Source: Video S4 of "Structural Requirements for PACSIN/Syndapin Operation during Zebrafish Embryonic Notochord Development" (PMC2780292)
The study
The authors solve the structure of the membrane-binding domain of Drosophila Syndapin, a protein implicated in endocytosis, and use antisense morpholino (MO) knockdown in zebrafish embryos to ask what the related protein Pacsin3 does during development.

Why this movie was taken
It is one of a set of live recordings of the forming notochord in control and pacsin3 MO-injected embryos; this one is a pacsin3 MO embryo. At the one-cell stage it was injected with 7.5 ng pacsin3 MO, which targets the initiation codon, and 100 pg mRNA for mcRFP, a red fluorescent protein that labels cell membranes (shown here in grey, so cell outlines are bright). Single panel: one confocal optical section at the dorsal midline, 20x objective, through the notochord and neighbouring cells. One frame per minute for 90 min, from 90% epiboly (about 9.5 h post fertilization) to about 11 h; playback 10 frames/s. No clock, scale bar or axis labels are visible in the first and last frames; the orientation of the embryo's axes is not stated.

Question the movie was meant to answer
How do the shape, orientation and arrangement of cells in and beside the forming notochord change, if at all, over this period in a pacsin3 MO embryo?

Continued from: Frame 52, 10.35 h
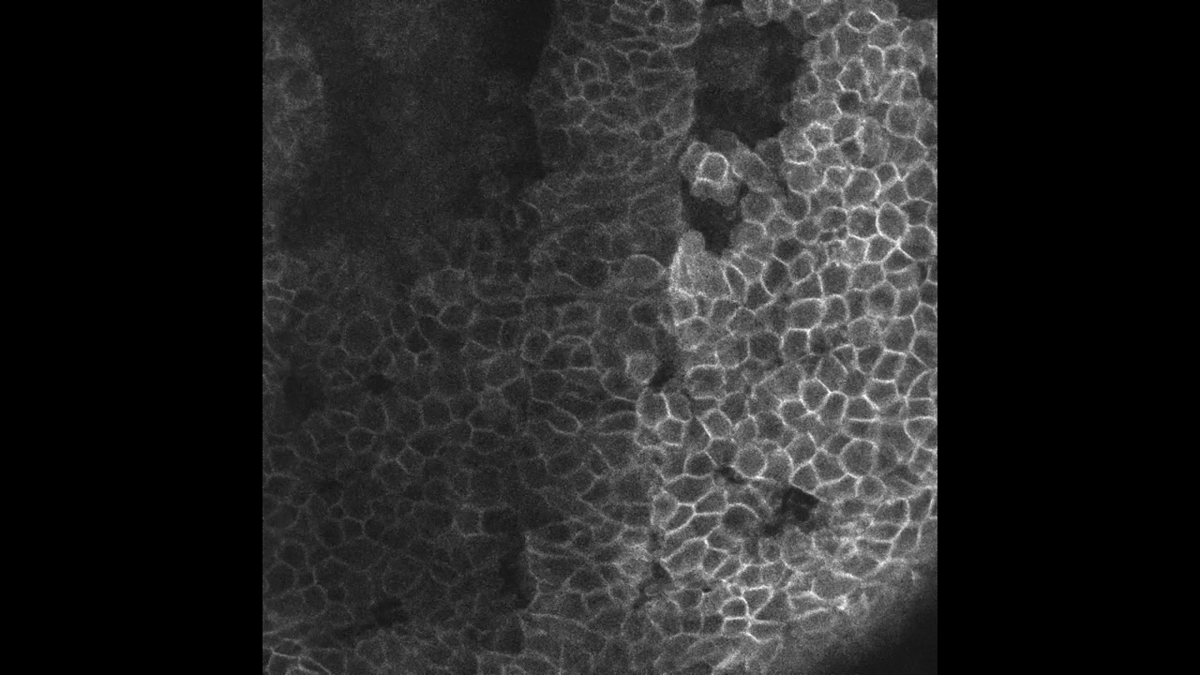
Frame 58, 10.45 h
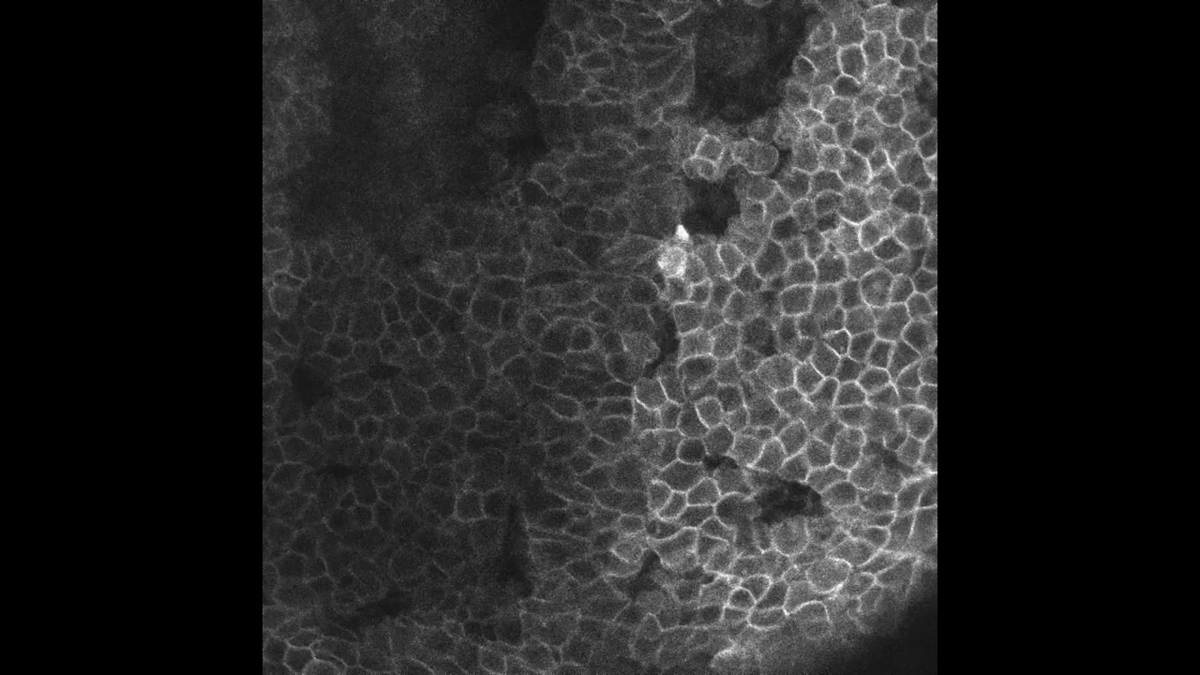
The strongly labelled border cell stops advancing and contracts against the axial edge. Its tip balloons into a rounded lobe at 10.37-10.38 h while the broad body behind it shrinks from view, as if the contents had flowed forward. From 10.42 h the cell slips back and toward the axis, growing compact and much brighter, and by 10.45 h a small, intense point or fragment sits at its front. Crumpled membrane on a retracting cell would concentrate mcRFP this way; early death with fragmentation is another possibility, and a separate cell entering the section is not excluded. The tip therefore lacked the lasting hold I inferred earlier.

A paraxial cell far from the midline divides. It had stayed round since about 10.2 h, lengthens at 10.35 h, pinches at 10.37 h, and by 10.40 h two small daughters lie one behind the other, roughly parallel to the axis.

Behind the border cell, the cleft along the axis lengthens, and a slit beside the protruding group's neck persists from 10.37 h, so that attachment is weakening. Even so, the sheet converges by about a quarter of a cell diameter. The axis, its cells still transverse in many rows, stretches by about 3% and is now roughly a quarter narrower midway than at the start.

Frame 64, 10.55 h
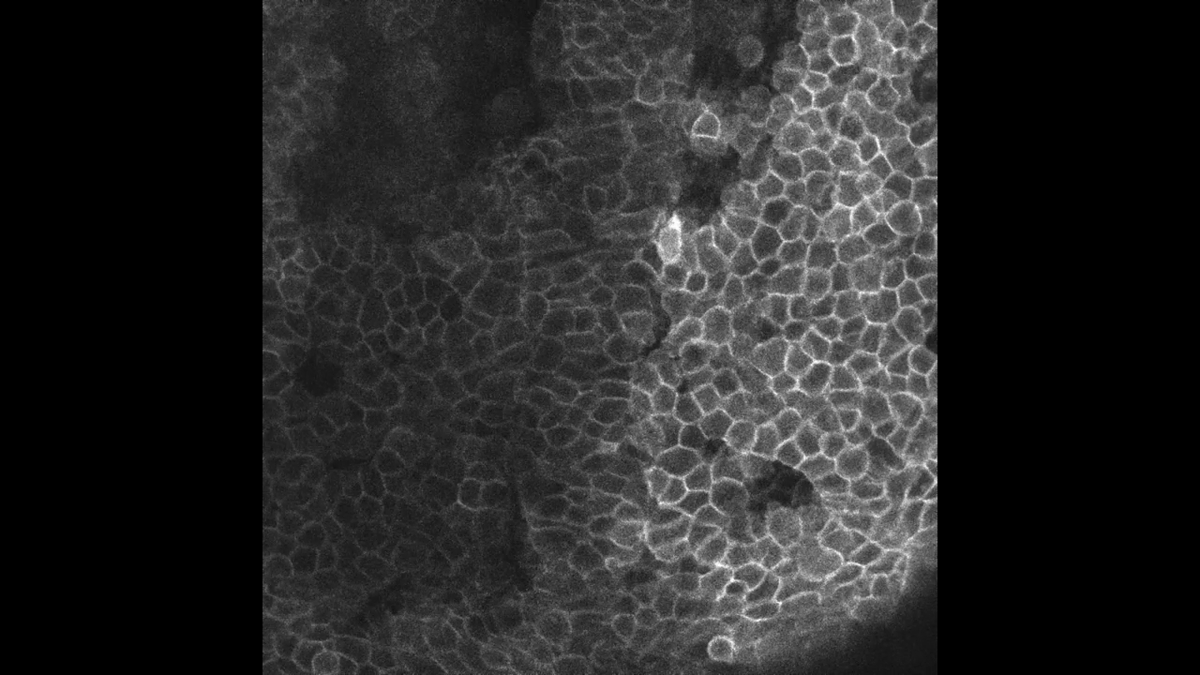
The paraxial mesoderm makes a steady convergence gain on the brighter-labelled flank. The sheet moves medially by about a quarter to a third of a cell diameter, most in its lateral part, and rounded cells encroach on the pocket. Contacts remain unstable: the protruding group's neck thins and opens around 10.52 h, partly refills, and is still loose at 10.55 h. The cleft along the axis widens at 10.48 h, then narrows to a slit. A gap farther along this border closes and the dimmer flank's cleft thins, probably as cells pack inward, although dim cells appearing in other gaps suggest some focus shift.

The strongly labelled border cell re-lengthens parallel to the axis from 10.47 h. The intense point stays joined to it as a tapered tip, so fragmentation now looks unlikely. It holds that polarized shape but, allowing for bulk drift, gains little ground.

Axial cells stay stacked and transversely elongated. The axis stretches by about another 3% while its midway portion slims a little more, so lengthening and narrowing continue together.

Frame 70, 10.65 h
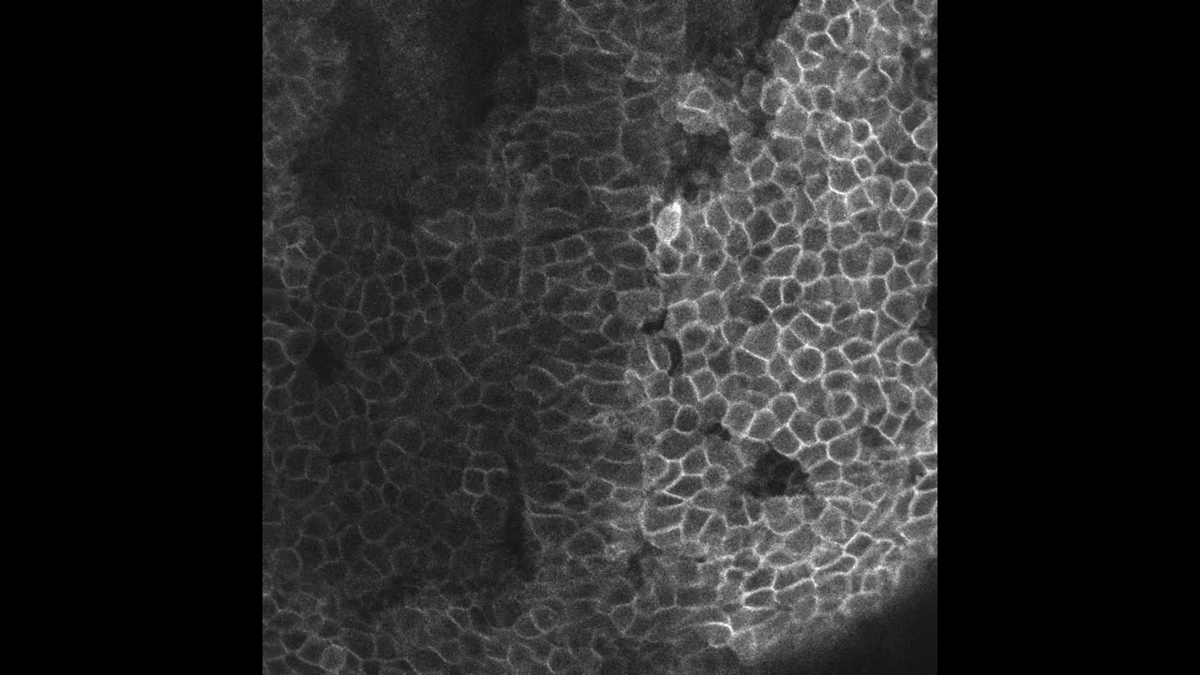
The axis is becoming more orderly, most clearly midway along. More chordamesoderm cells there now stretch across the band in rows between straight edges, and some rows appear toward the open end, supporting the spread of mediolateral polarity I tentatively noted at 10.20 h, though focus may contribute. This alignment goes with continuing shape change of the whole rod: it stretches by about 3% in these six minutes, and midway it is now nearly a third narrower than at the start.

Contact between axis and paraxial mesoderm keeps remodelling. The slit reopens by 10.57 h, then narrows by 10.65 h. Meanwhile, a second gap appears slightly lateral and becomes a crescent beside a border cell that remains against the axis. That cell has probably lost its hold on paraxial neighbours rather than on the axis, so cohesion can fail within the flank too.

The strongly labelled border cell stays tapered but only rides the bulk drift. A finger-like projection crosses part of the pocket near it at 10.60 h and soon fades, suggesting brief probing. The protruding group changes its rounded outline without spreading and the pocket stays open, while the sheet lateral to it moves medially by about a quarter of a cell diameter.

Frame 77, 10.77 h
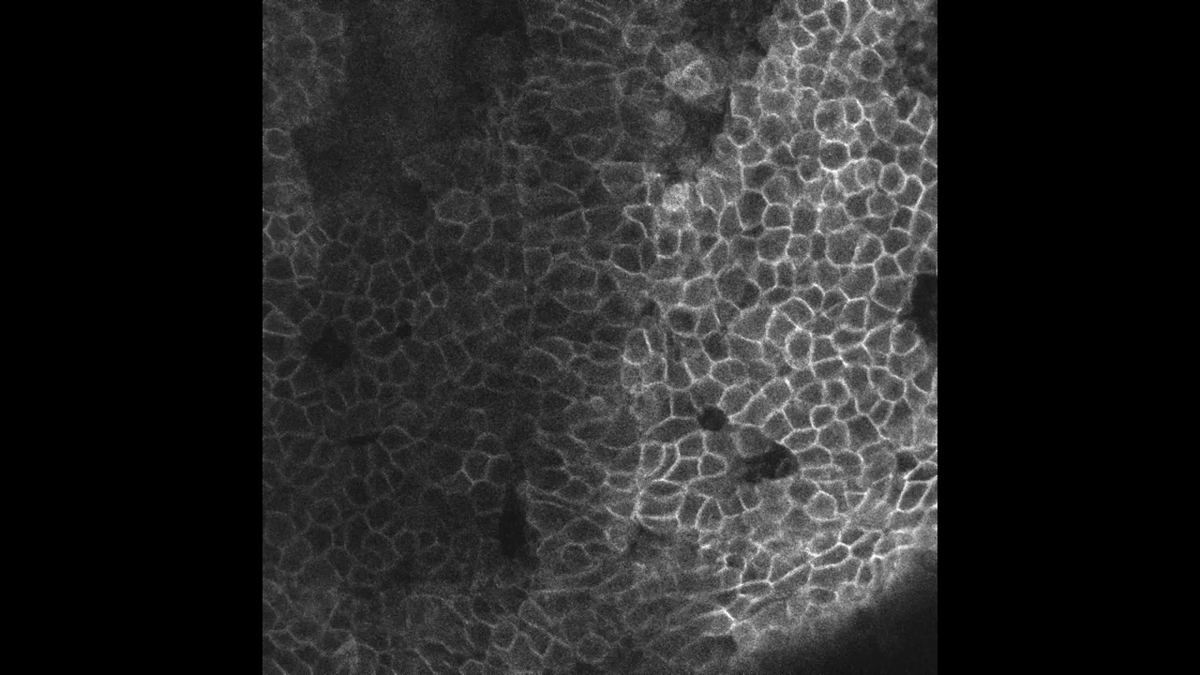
The paraxial mesoderm keeps exchanging weak contacts, and its protruding group loses much of its tie to the sheet. The neck loosens and refills until 10.75 h; at 10.77 h an open space separates the two, although many outlines change in that last minute, so a focus shift may contribute. The cleft beside the axis lengthens at 10.68 h, then mostly closes, while the crescent thins, briefly reopens at 10.75 h and ends as a slit. A smaller gap within the flank rounds into a smooth hole, probably as its surrounding cells pull taut.

The strongly labelled border cell loses its taper by about 10.73 h, then dims into a ragged, rounded remnant. It has probably retracted and left the section; breakdown remains possible.

Convergent extension carries on regardless of these local breaks. Tissue near the pocket shifts farther along the axis than tissue near the interior holes, stretching the axis by 3-4%, and the lateral sheet moves medially by about a third of a cell diameter. Axial cells still form many transverse rows, and the axis beside the cleft is about a third narrower than at the start.

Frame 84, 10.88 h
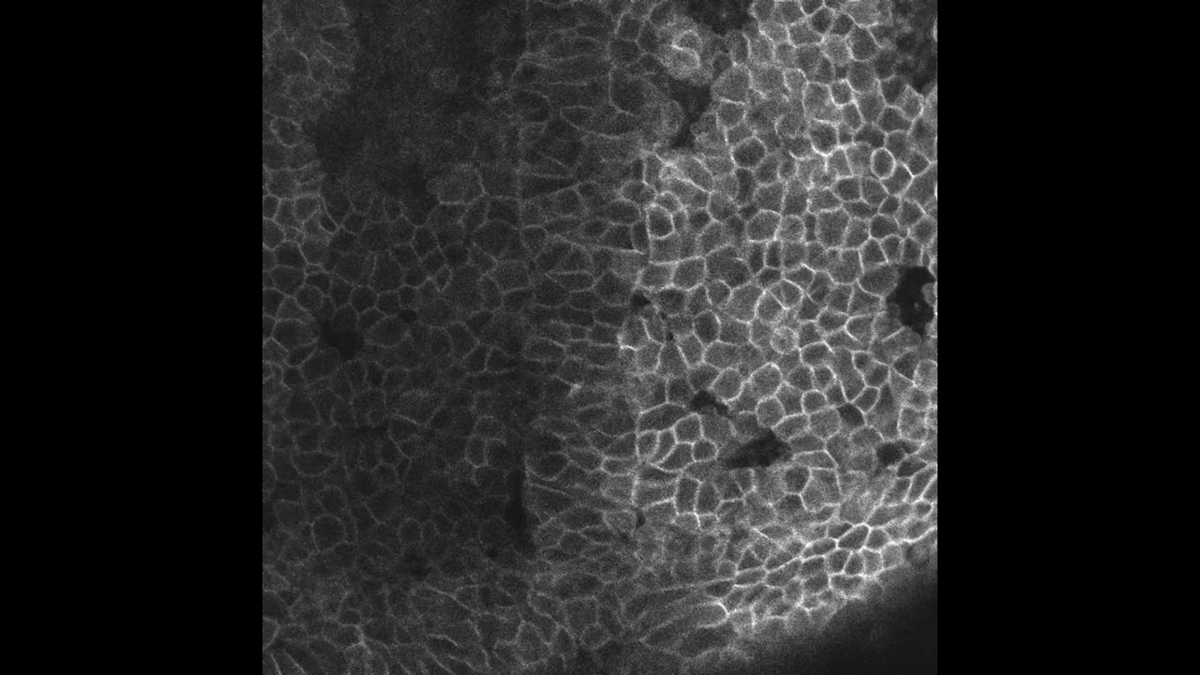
The paraxial mesoderm makes another convergence gain on the brighter-labelled flank. Its sheet moves medially past one end of the pocket, the space between it and the protruding group shrinks, and by 10.87-10.88 h the two touch or nearly touch again. A dim, rounded cell also bulges into the pocket from the axial side. Where the strongly labelled cell's remnant lay, cells now pack against the axis along a fairly straight border. They probably spread in from the flank, although some may have risen into the section.

Contacts remain short-lived: the cleft at the axis reopens by 10.78 h, nearly closes, reopens by 10.83 h and shrinks to pinholes by 10.88 h. The hole I attributed to taut neighbours becomes irregular and narrower as tissue encroaches, so sustained tension now looks less likely.

More chordamesoderm cells toward the open end appear stretched across the axis, and the dimmer flank's cleft thins. Tissue near the pocket again outpaces tissue near the interior holes, adding about 3% of stretch, while the lateral flank converges by a third to half of a cell diameter. Midway, the axis is now more than a third narrower than at the start.

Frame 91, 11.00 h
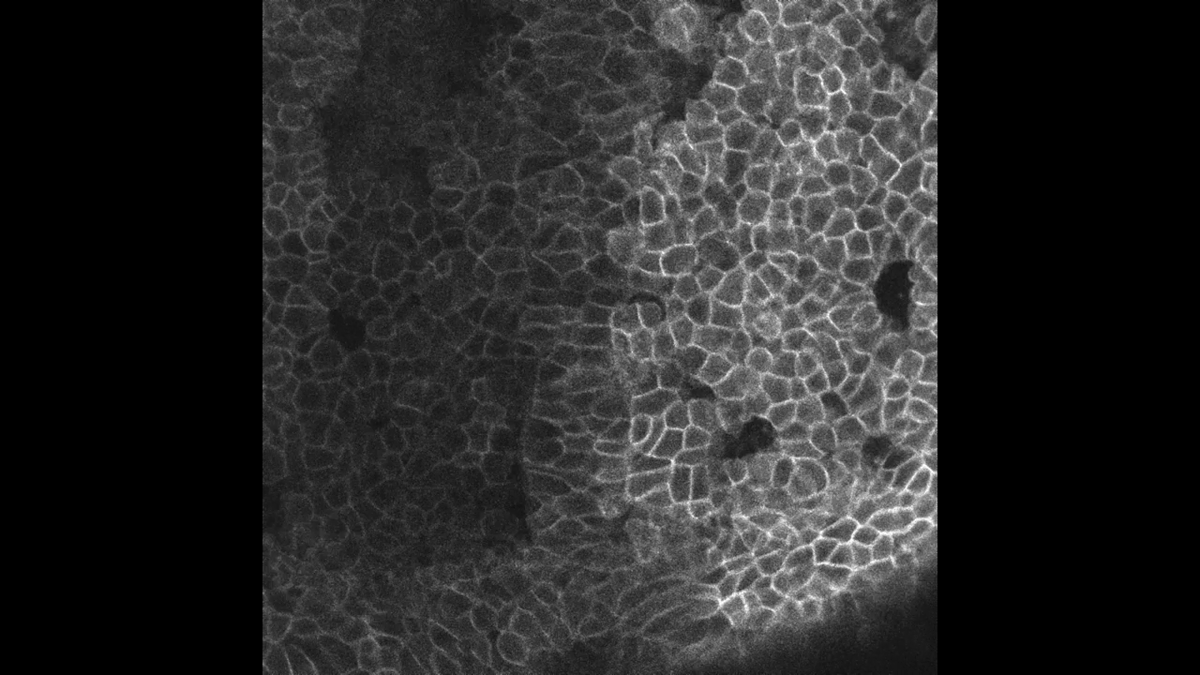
The paraxial mesoderm keeps converging in this pacsin3 MO embryo. On the brighter-labelled flank, the lateralmost hole moves medially by about two-thirds of a cell diameter and a hole nearer the axis by about half, so the flank is probably compressing mediolaterally. The dimmer flank also closes in as its cleft thins. Tissue beside the pocket again outpaces tissue around the interior holes, stretching the axis by about 2%. A rigid tilt would move a flat section as one, so this is probably real extension, though cells moving in depth could contribute.

Contact with the axis stays unstable: the pinhole cleft widens by 10.92-10.93 h, nearly closes by 10.97 h, then returns as a thin crescent around a border cell. Between there and the pocket, the border I called fairly straight becomes uneven where a rounded cell bulges into view from 10.92 h.

Midway along, chordamesoderm cells form tidy transverse rows, and transverse cells are now common toward the open end too. Followed at the same tissue level, the axis is more than a third narrower than at 9.50 h and roughly 50% longer. Polarization, convergence and extension therefore persist despite the knockdown.

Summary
The notochord forms as chordamesoderm cells lengthen across the midline and intercalate, while paraxial mesoderm converges from both sides and a boundary keeps the tissues apart. In this pacsin3 MO embryo these behaviours continued. At 9.50 h the axis was already a cohesive band, with wide clefts along part of it and many polygonal cells. Transversely elongated cells became common midway along by 9.92 h, more orderly there by 10.65 h, and formed tidy rows reaching toward the open end at 11.00 h.

Beneath restless edges, convergence was steady: the brighter flank moved medially by about a cell diameter every 25-40 minutes, fastest laterally and late. Followed at the same tissue level, the axis narrowed by more than a third. Its tissue stretched along the axis by roughly 50% over the 90 minutes (11% in the first half hour, then 18% and 14%). A rigid tilt cannot stretch a flat section, though cells moving in depth could contribute. Contacts between paraxial cells and the axis formed and broke repeatedly.

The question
Axial cells changed from mixed polygonal and elongated shapes (9.50 h) to largely transverse rows midway along (10.65, 11.00 h), with fewer cells across a narrower, longer axis. Order remained uneven along it. Neighbouring paraxial cells stayed rounded to polygonal without strong alignment, but packed inward, closing much of the large clefts. Thus knockdown did not abolish polarization, convergence, extension or boundary formation.

The companion movies suggest what differs. In the control, axial cells already lie across a straight-edged rod in the first frame, and the axis stretches about 39% in only 50 frames. A milder morphant is also orderly from the start and stretches about 40% over 90 minutes. Here ordering and extension begin late and the borders are ragged, so delayed alignment fits better than blocked intercalation. With one embryo of each kind, differing depth and stage, and no measure of knockdown, this remains a comparison and not proof of cause.

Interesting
1. A strongly labelled cell travelled several cell diameters along the axial border (10.22-10.35 h), retracted, became tapered again, then rounded and faded by 10.77 h. A similar cell on the other border rounded, became a spindle and vanished by 9.78 h. They may be migrating cells using the interface, or stressed cells. Moderately sure of movement, unsure of identity and fate. Test: photoconvert such cells, image z-stacks and add a death reporter.

2. Paraxial contacts with the axis and within the flank repeatedly opened and resealed (9.62-11.00 h) while tissue convergence went on steadily. Pacsin3 loss might alter cadherin turnover; in zebrafish axial mesoderm, E-cadherin recycling affects cell cohesion [PMC7609436]. Wild-type mesoderm may do this too. Fairly sure of the instability, unsure of the cause. Test: measure contact lifetimes and tagged cadherin in controls, morphants and MO-resistant rescues.

3. Brightly labelled, blocky cells lined part of the axial border at 10.65 and 11.00 h. They could be adaxial cells, the slow-muscle precursors, which begin *myf5* and *myod* expression beside the nascent notochord from about 75% epiboly and converge into two rows [PMC7197714]. Low to moderate confidence. Test: use a *myod* or *prdm1a* reporter and follow their fate.

